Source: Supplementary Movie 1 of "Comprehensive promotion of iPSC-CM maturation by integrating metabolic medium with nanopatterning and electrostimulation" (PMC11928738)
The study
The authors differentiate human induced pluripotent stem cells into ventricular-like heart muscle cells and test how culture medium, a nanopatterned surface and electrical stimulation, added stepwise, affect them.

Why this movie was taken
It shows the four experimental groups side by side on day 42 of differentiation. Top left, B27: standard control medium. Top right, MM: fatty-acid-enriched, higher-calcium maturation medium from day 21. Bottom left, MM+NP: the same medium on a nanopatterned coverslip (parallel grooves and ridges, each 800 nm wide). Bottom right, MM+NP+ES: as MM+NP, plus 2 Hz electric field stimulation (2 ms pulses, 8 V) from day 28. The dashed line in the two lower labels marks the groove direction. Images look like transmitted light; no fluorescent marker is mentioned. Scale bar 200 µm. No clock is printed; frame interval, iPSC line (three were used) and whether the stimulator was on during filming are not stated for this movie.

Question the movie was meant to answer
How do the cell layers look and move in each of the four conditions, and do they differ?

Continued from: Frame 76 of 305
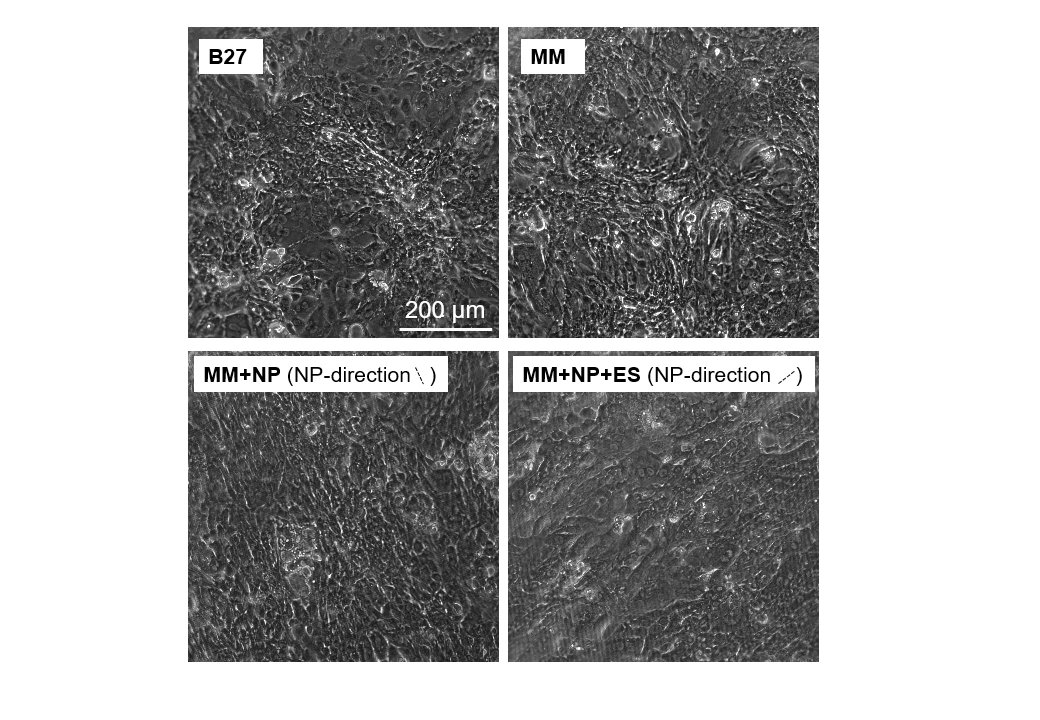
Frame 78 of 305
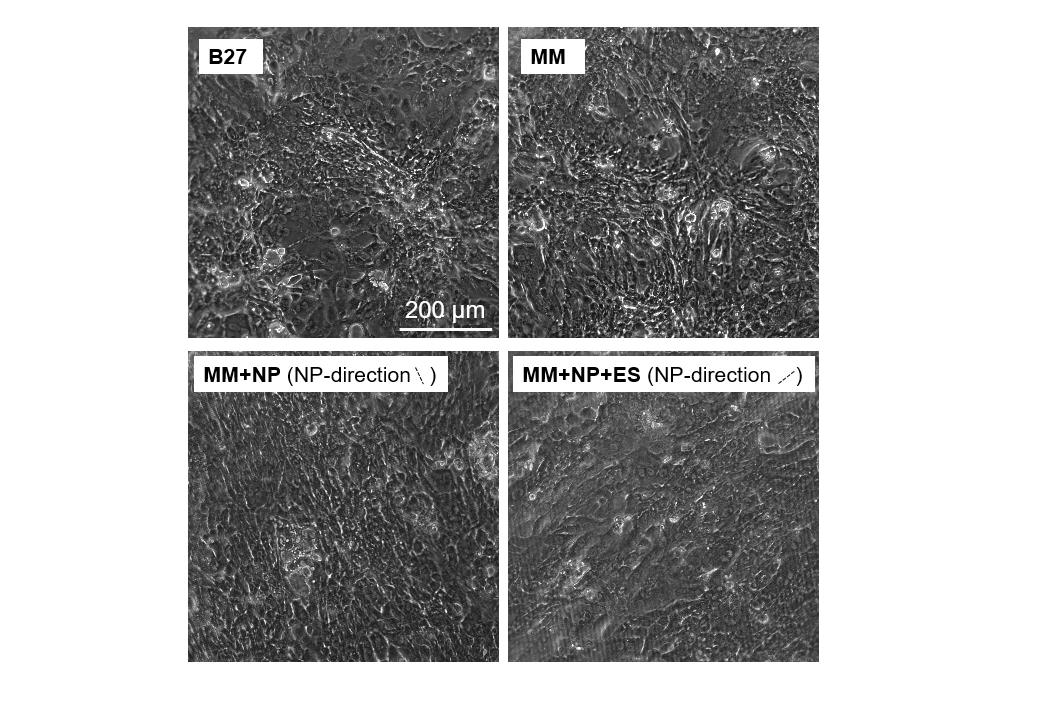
The MM+NP+ES sheet contracts quickly while the others finish relaxing. Its cells move about 0.3 µm on average in two steps, and nearly all in the direction of earlier strokes, mainly along the groove axis. That upstroke is about 15 frames after the last, so the rhythm holds, consistent with capture of 2 Hz pulses if filming was near video rate.

MM and MM+NP cells lose much of their remaining displacement as the last crossbridges detach. B27 cells are almost at rest, with a smooth patch and visible fine process, and move little. The slow creep that remains may be elastic recoil of cells and matrix, or the last calcium being cleared.

The contrast in timing is clear: three sheets are entering or reaching diastole as the stimulated sheet starts again.

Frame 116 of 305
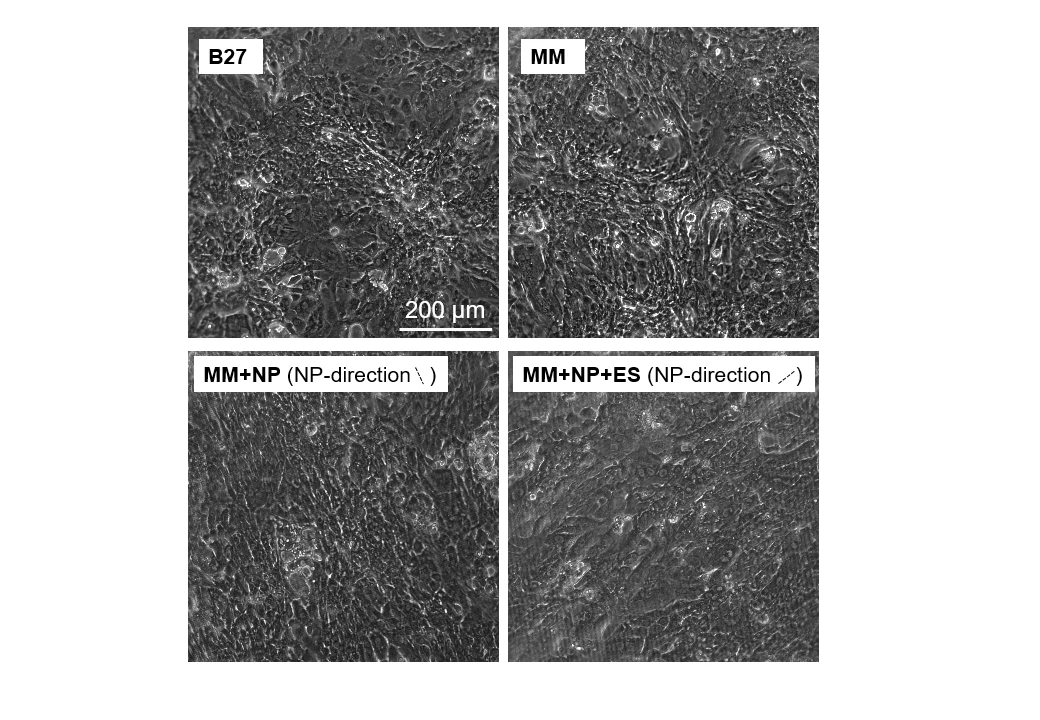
B27 and MM rest and then each start a new beat. B27 contracts from about frame 108, some 55 frames after its previous onset near 53, and is at its peak by the end. Its thin cells beside the flat patch again show lines as the strands load them. MM starts near frame 113, about 61 frames after its last onset, and is still shortening. Most mobile parts of each sheet start within about four frames of one another, as expected for cells coupled by gap junctions. Such regular, slow beating fits spontaneous pacemaking.

MM+NP finishes relaxing near frame 80 and then stays in diastole, so its cycle is longer than that of either sheet.

MM+NP+ES cells make two further strokes, near frames 92 and 108, after peaking near 80. They keep the roughly 15-frame interval, and alternate beats still differ locally, supporting alternans at an imposed fast rate.

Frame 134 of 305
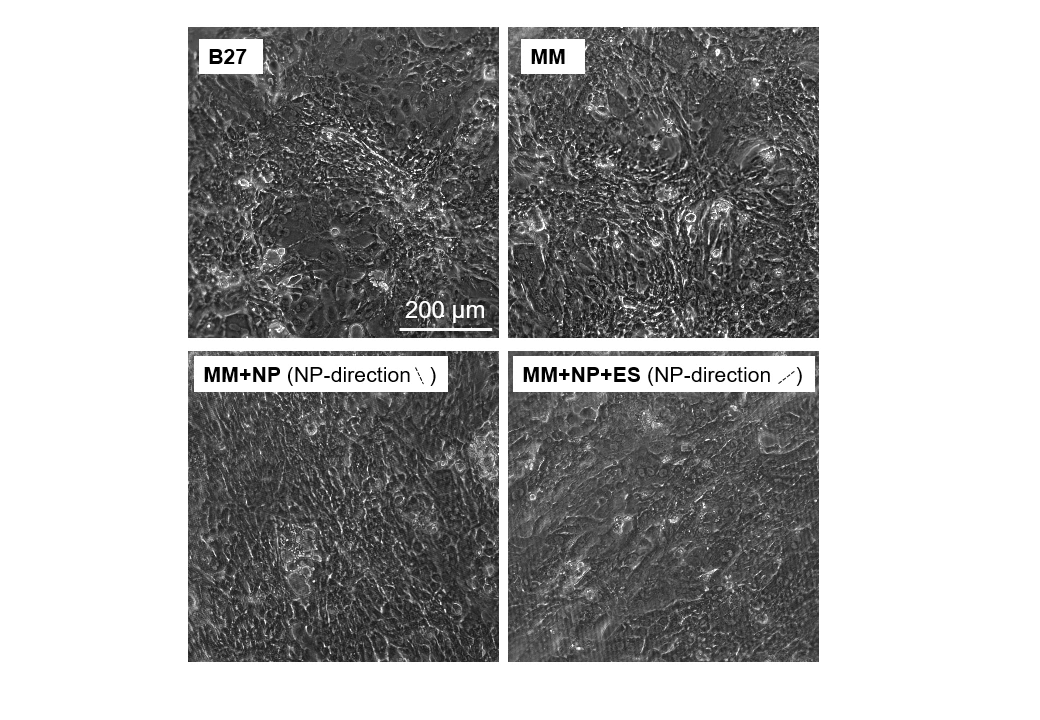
The MM+NP sheet makes a clear contraction, starting near frame 127, some 78 frames after its last onset. By the end its cells are close to full displacement, about 1.2 µm on average and over 2 µm in the most mobile parts. The movement follows the long axis of the cells, close to the groove axis, so aligned myofibrils are converting the stroke into one preferred direction.

B27 passes its peak early, is half relaxed by about frame 126 and rests by the end. The lines in its thin cells fade and the fine process stands out, as the strands unload them. MM reaches its peak near frame 121 and is only partly relaxed at the end, again holding its contraction longer than B27.

MM+NP+ES cells contract near frame 123 and return almost to rest by 134, completing another beat at the fast rhythm.

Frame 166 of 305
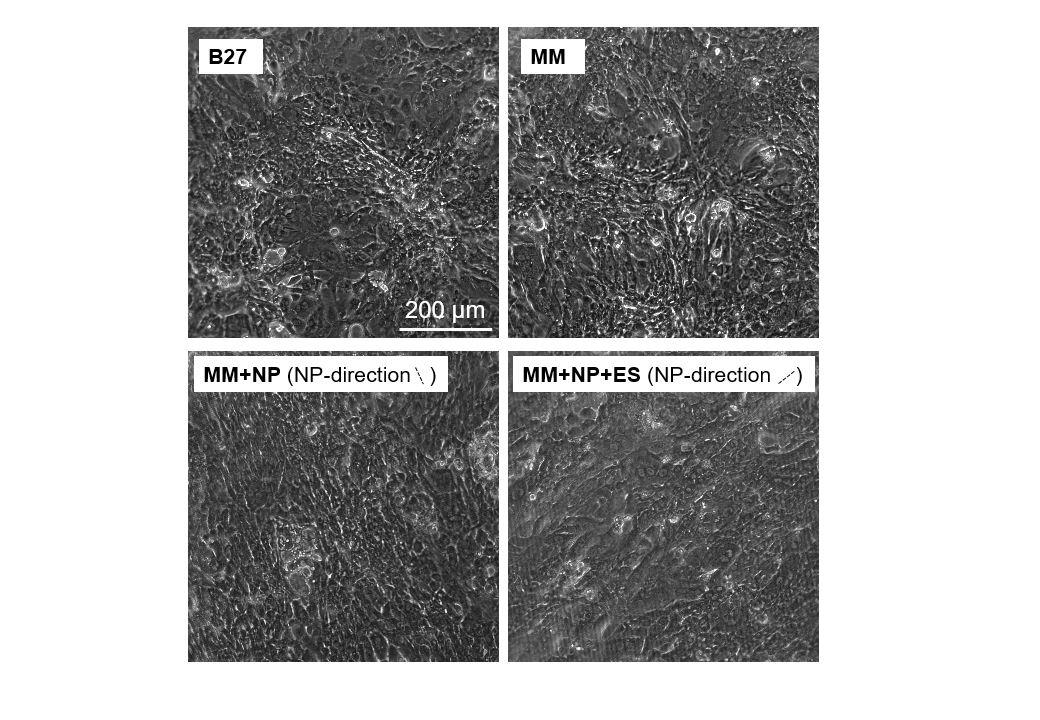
The MM+NP sheet completes its beat. It peaks near frame 139, is half relaxed by about 152 and rests from roughly 160. Its cells return along the grooves to the places they left, so this is elastic, reversible shortening rather than remodelling.

MM also finishes relaxing, half by about frame 136, and then stays in diastole to the end. B27 rests for most of the interval and contracts again from about frame 163, 55 frames after its last onset, with faint lines returning beside the flat patch as the strands load it. The phases differ because each culture follows its own pacemaker.

MM+NP+ES cells make two more strokes, near frames 138 and 153, and are back near their shortest displacement at the end. They fit two beats into a time when the unpaced grooved sheet completes less than one cycle, which favours pacing as the cause of the faster rate.

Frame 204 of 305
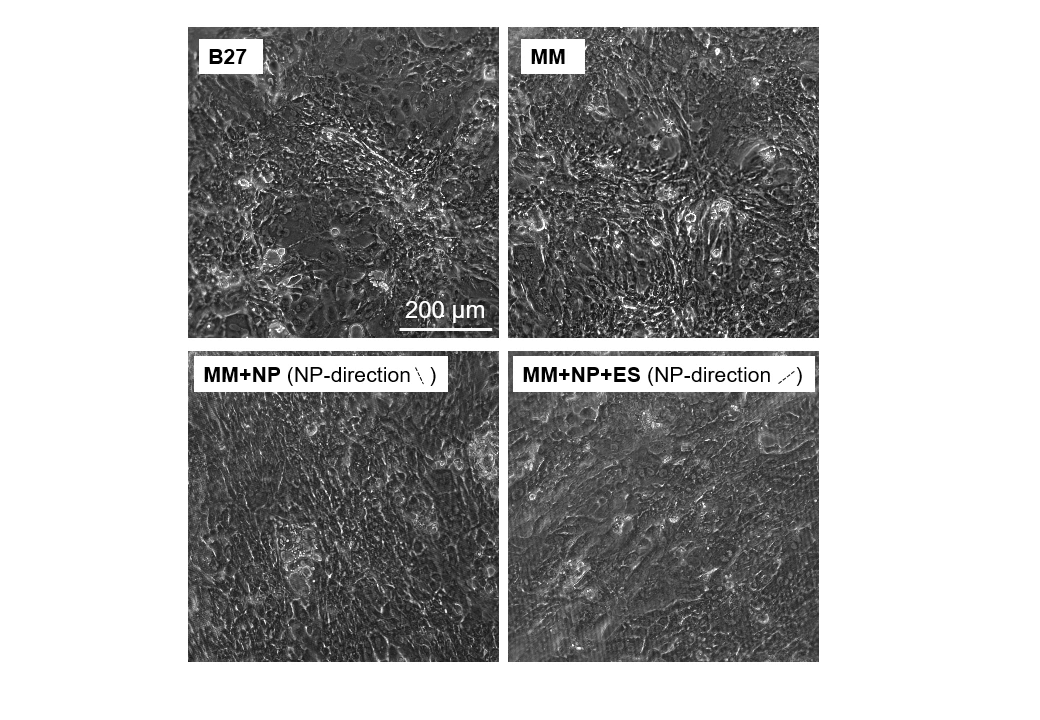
B27 and MM each carry out a contraction and relaxation. B27 peaks near frame 171, is half relaxed by about 180 and rests from roughly 190, with its flat patch smooth and the fine process clear. Its repeat at 55 frames is very regular, which argues for steady spontaneous pacemaking. MM starts near frame 174, 61 frames after its previous onset, peaks near 182 and is almost relaxed by the end. The most mobile parts of MM shift by about 2.5 µm, so it contracts visibly, more than B27 in these fields.

MM+NP cells stay at rest throughout this interval, aligned along the grooves, in the long pause of their slower rhythm.

MM+NP+ES cells contract near frames 169, 184 and 199. The spacing remains about 15 frames, and alternate strokes still differ in local size and direction. A regular rate with alternating responses fits captured pulses better than irregular spontaneous activity.

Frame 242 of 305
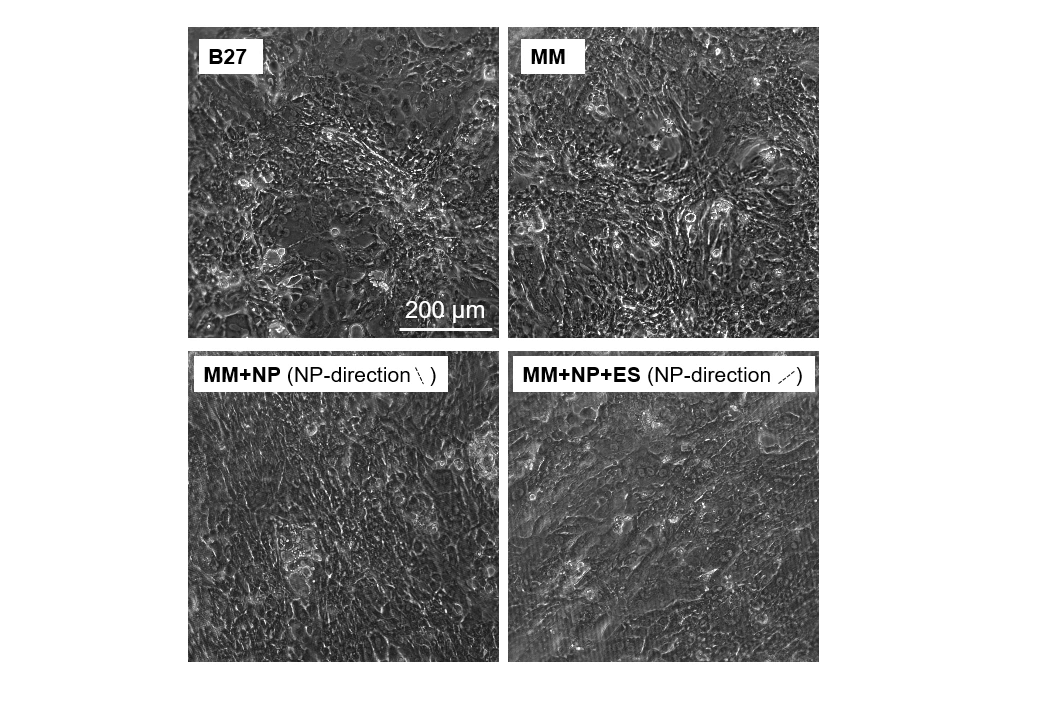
MM+NP and B27 each complete a beat, and MM starts one. MM+NP contracts from about frame 205, peaks near 217 and is half relaxed by 230. Its onset comes 78 frames after the last, so it is the slowest of the four. Its cells again move mostly along the grooves. B27 contracts from about frame 218, peaks near 226 and is nearly relaxed by the end. Its patch looks alike at both ends because the beat falls between them. MM rests until about frame 235 and is close to full contraction at the end, when its left-hand clump and lower strands are displaced together.

MM+NP+ES cells contract near frames 215 and 230 and relax again by the end. Alternating strokes persist in some patches.

These staggered beats in separate cultures show independent rhythms, probably spontaneous in three sheets and paced in the fourth.

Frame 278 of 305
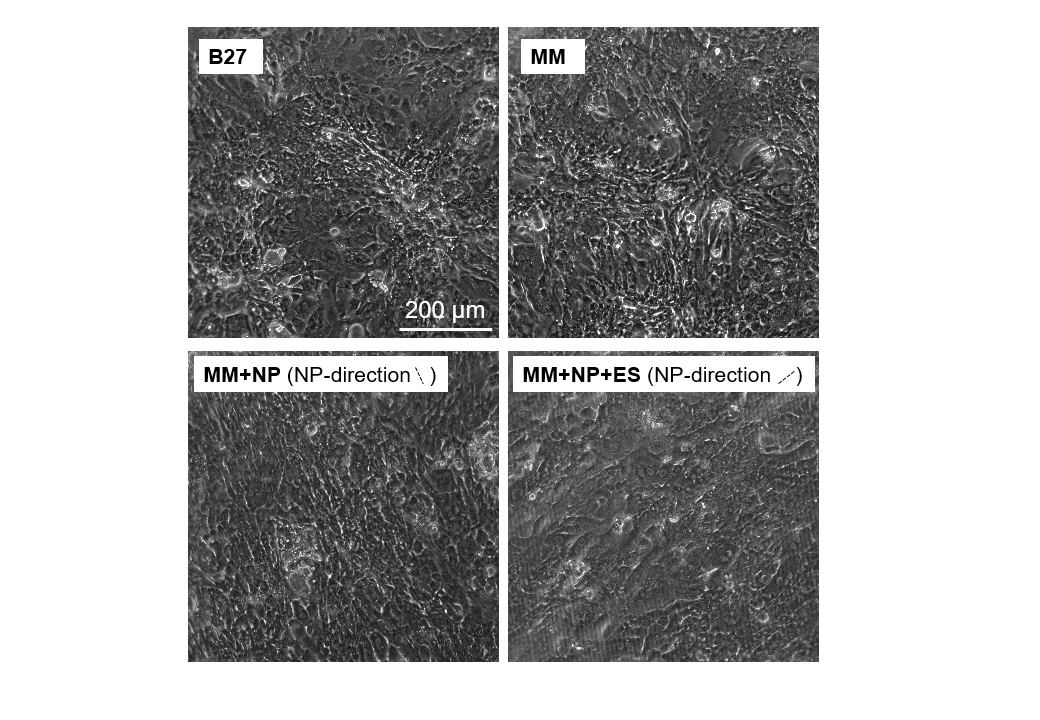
MM completes a contraction and B27 begins one. MM peaks near frame 244, is half relaxed by about 259 and rests from roughly 265. Its left-hand clump and lower strands return to their resting outlines, as expected when calcium is pumped back into the sarcoplasmic reticulum and crossbridges detach. B27 rests until about frame 273 and then contracts quickly. At the end it is near its peak, the fine process is harder to see and the thin cells beside the flat patch are lined again. The round cell still hardly shifts, although other parts of the sheet move by 2 to 3 µm.

MM+NP cells stay in diastole throughout, within the long pause of their 78-frame cycle, so their stillness does not mean weak beating.

MM+NP+ES cells contract near frames 245, 261 and 276 and are near peak at the end, keeping their fast and regular rhythm.

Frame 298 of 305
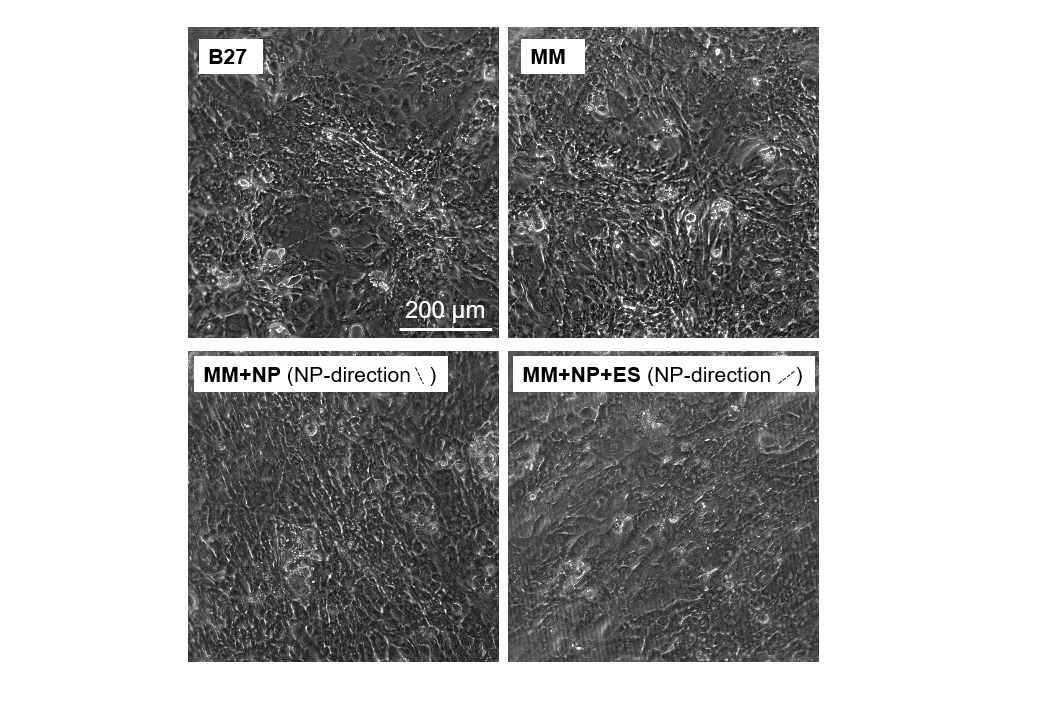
B27 relaxes as MM+NP and MM contract. B27 peaks near frame 281, is half relaxed by about 291 and is almost at rest by the end. The patch smooths, the fine process stands out and the strand unloads its thin neighbours. Its contraction stays above half height for about 17 frames of a 55-frame cycle, so most of the cycle is diastole.

MM+NP contracts from about frame 282 and peaks near 293, displacing cells mainly along the grooves. At the end it is only starting to relax. MM rests until about frame 296 and then shortens abruptly, more than halfway to its peak within two or three frames, in line with its 61-frame rhythm.

MM+NP+ES cells relax from a peak near frame 279, contract again near 291 and are relaxing at the end. Their short cycle leaves little time at rest.

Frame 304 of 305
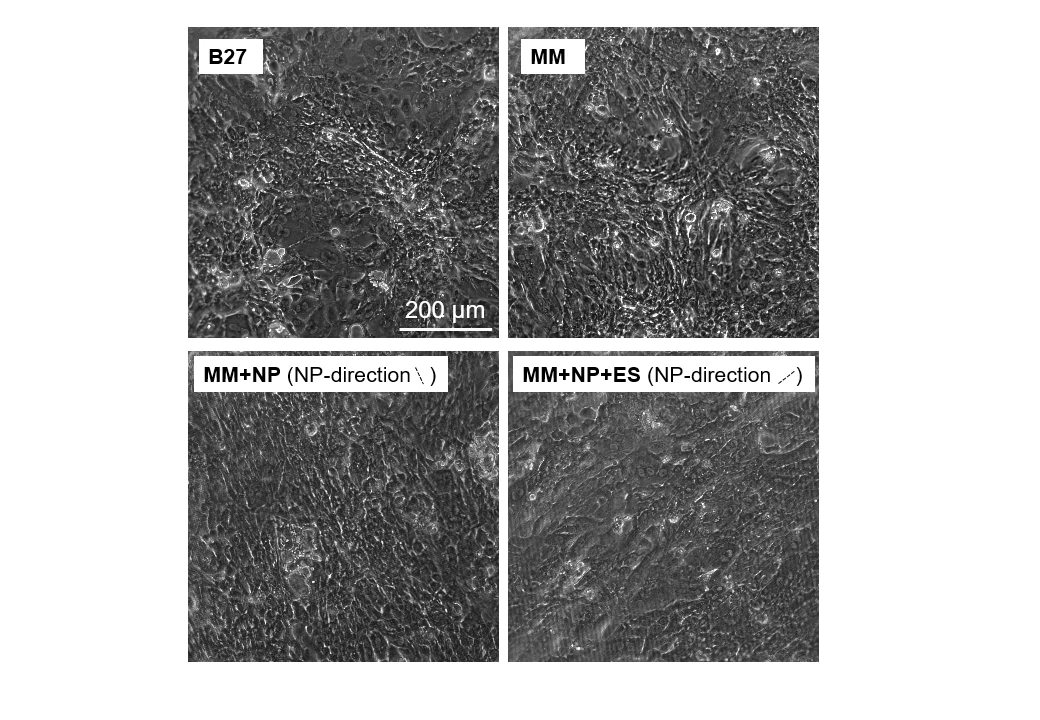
MM reaches full contraction while MM+NP and MM+NP+ES relax and B27 rests. MM cells move from about 0.8 to 1.3 µm from rest on average. MM+NP cells return partway along the grooves. MM+NP+ES cells come back close to their shortest displacement. B27 keeps its smooth patch and visible fine process, with crossbridges probably mostly detached.

Over the movie all four sheets beat regularly. Onsets are about 55 frames apart in B27, 61 in MM, 78 in MM+NP and 15.3 in MM+NP+ES. If the last follows the 2 Hz pulses and all were filmed and shown at one speed, the others beat about 33, 30 and 24 times a minute. Cells and strokes follow the groove direction in both patterned sheets, but many directions in B27 and MM. Strokes are smaller in MM+NP+ES, where cells barely reach rest between beats. These are single fields, so they cannot rank force or maturity.

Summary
In ventricular-like cardiomyocytes, an action potential admits calcium, the sarcoplasmic reticulum releases more, and myofibrils shorten until it is pumped away. Gap junctions spread excitation through the sheet, and the substrate sets the pulling direction.

All four sheets beat throughout. B27 contracts about every 55 frames (onsets near 53, 108, 163, 218 and 273, with one in progress at the start). MM contracts every 61 (near 52, 113, 174, 235 and 296) and MM+NP every 78 (near 49, 127, 205 and 282), each with a long diastole. MM+NP+ES contracts every 15.3 frames with hardly any pause. Most strokes are only 1 to 3 µm and return to the same place, so paired still frames hide them. In B27 the lined patch (66, 116, 166, 278) is the contracted state and the smooth patch (46, 76, 134, 204, 304) the relaxed one. Calcium, voltage and force were not measured.

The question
The sheets differ in architecture and movement. B27 and MM cells have only local order and pull in many directions. Cells on grooves align with them and move mostly along that axis, about 1.4 times as far along as across it in MM+NP and 1.7 times in MM+NP+ES. At peak, the most mobile tenth shifts at least about 1.8 µm in B27, 2.5 in MM, 2.4 in MM+NP and 1.4 in MM+NP+ES. The last may be underestimated, because its cells barely reach rest and its contrast is low. Contraction stays above half height for about 17 frames in B27, 21 in MM, 24 in MM+NP and 9 in MM+NP+ES.

At ordinary video rate, 15.3 frames is half a second, so MM+NP+ES probably follows the 2 Hz pulses. Stimulator status is unstated, and fast spontaneous beating is possible. If that rate is right and all panels run at one speed, B27, MM and MM+NP beat about 33, 30 and 24 times a minute. Single fields without replicates cannot rank force or maturation.

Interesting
MM+NP+ES beats alternate. Some patches move much more, or in the opposite direction, on every second stroke (compare 5, 20, 35 and 50). The pattern is clear and repeats every 30.6 frames, but its cause is a guess. High-rate stimulation can induce contractile alternans, and ryanodine receptors that recover too slowly are one proposed mechanism (PMC11666346). Two-to-one capture in patches is another. Voltage and calcium mapping at stepped pacing rates would separate them.

The unpaced sheets slow in the order B27, MM, MM+NP. A more stable resting potential could lengthen the pause, since low inward-rectifier current leaves such cells depolarized and spontaneously active (PMC4315032, PMC10751953). Confidence is low from one field each. Replicate beat counts and patch-clamp recording would test it.

Thin cells beside the B27 flat patch become lined at each contraction while the round cell hardly moves (76, 116). Stronger strands may pucker weakly contractile neighbours, possibly non-myocytes. Troponin T and vimentin staining with traction-force microscopy on a compliant gel would test this.

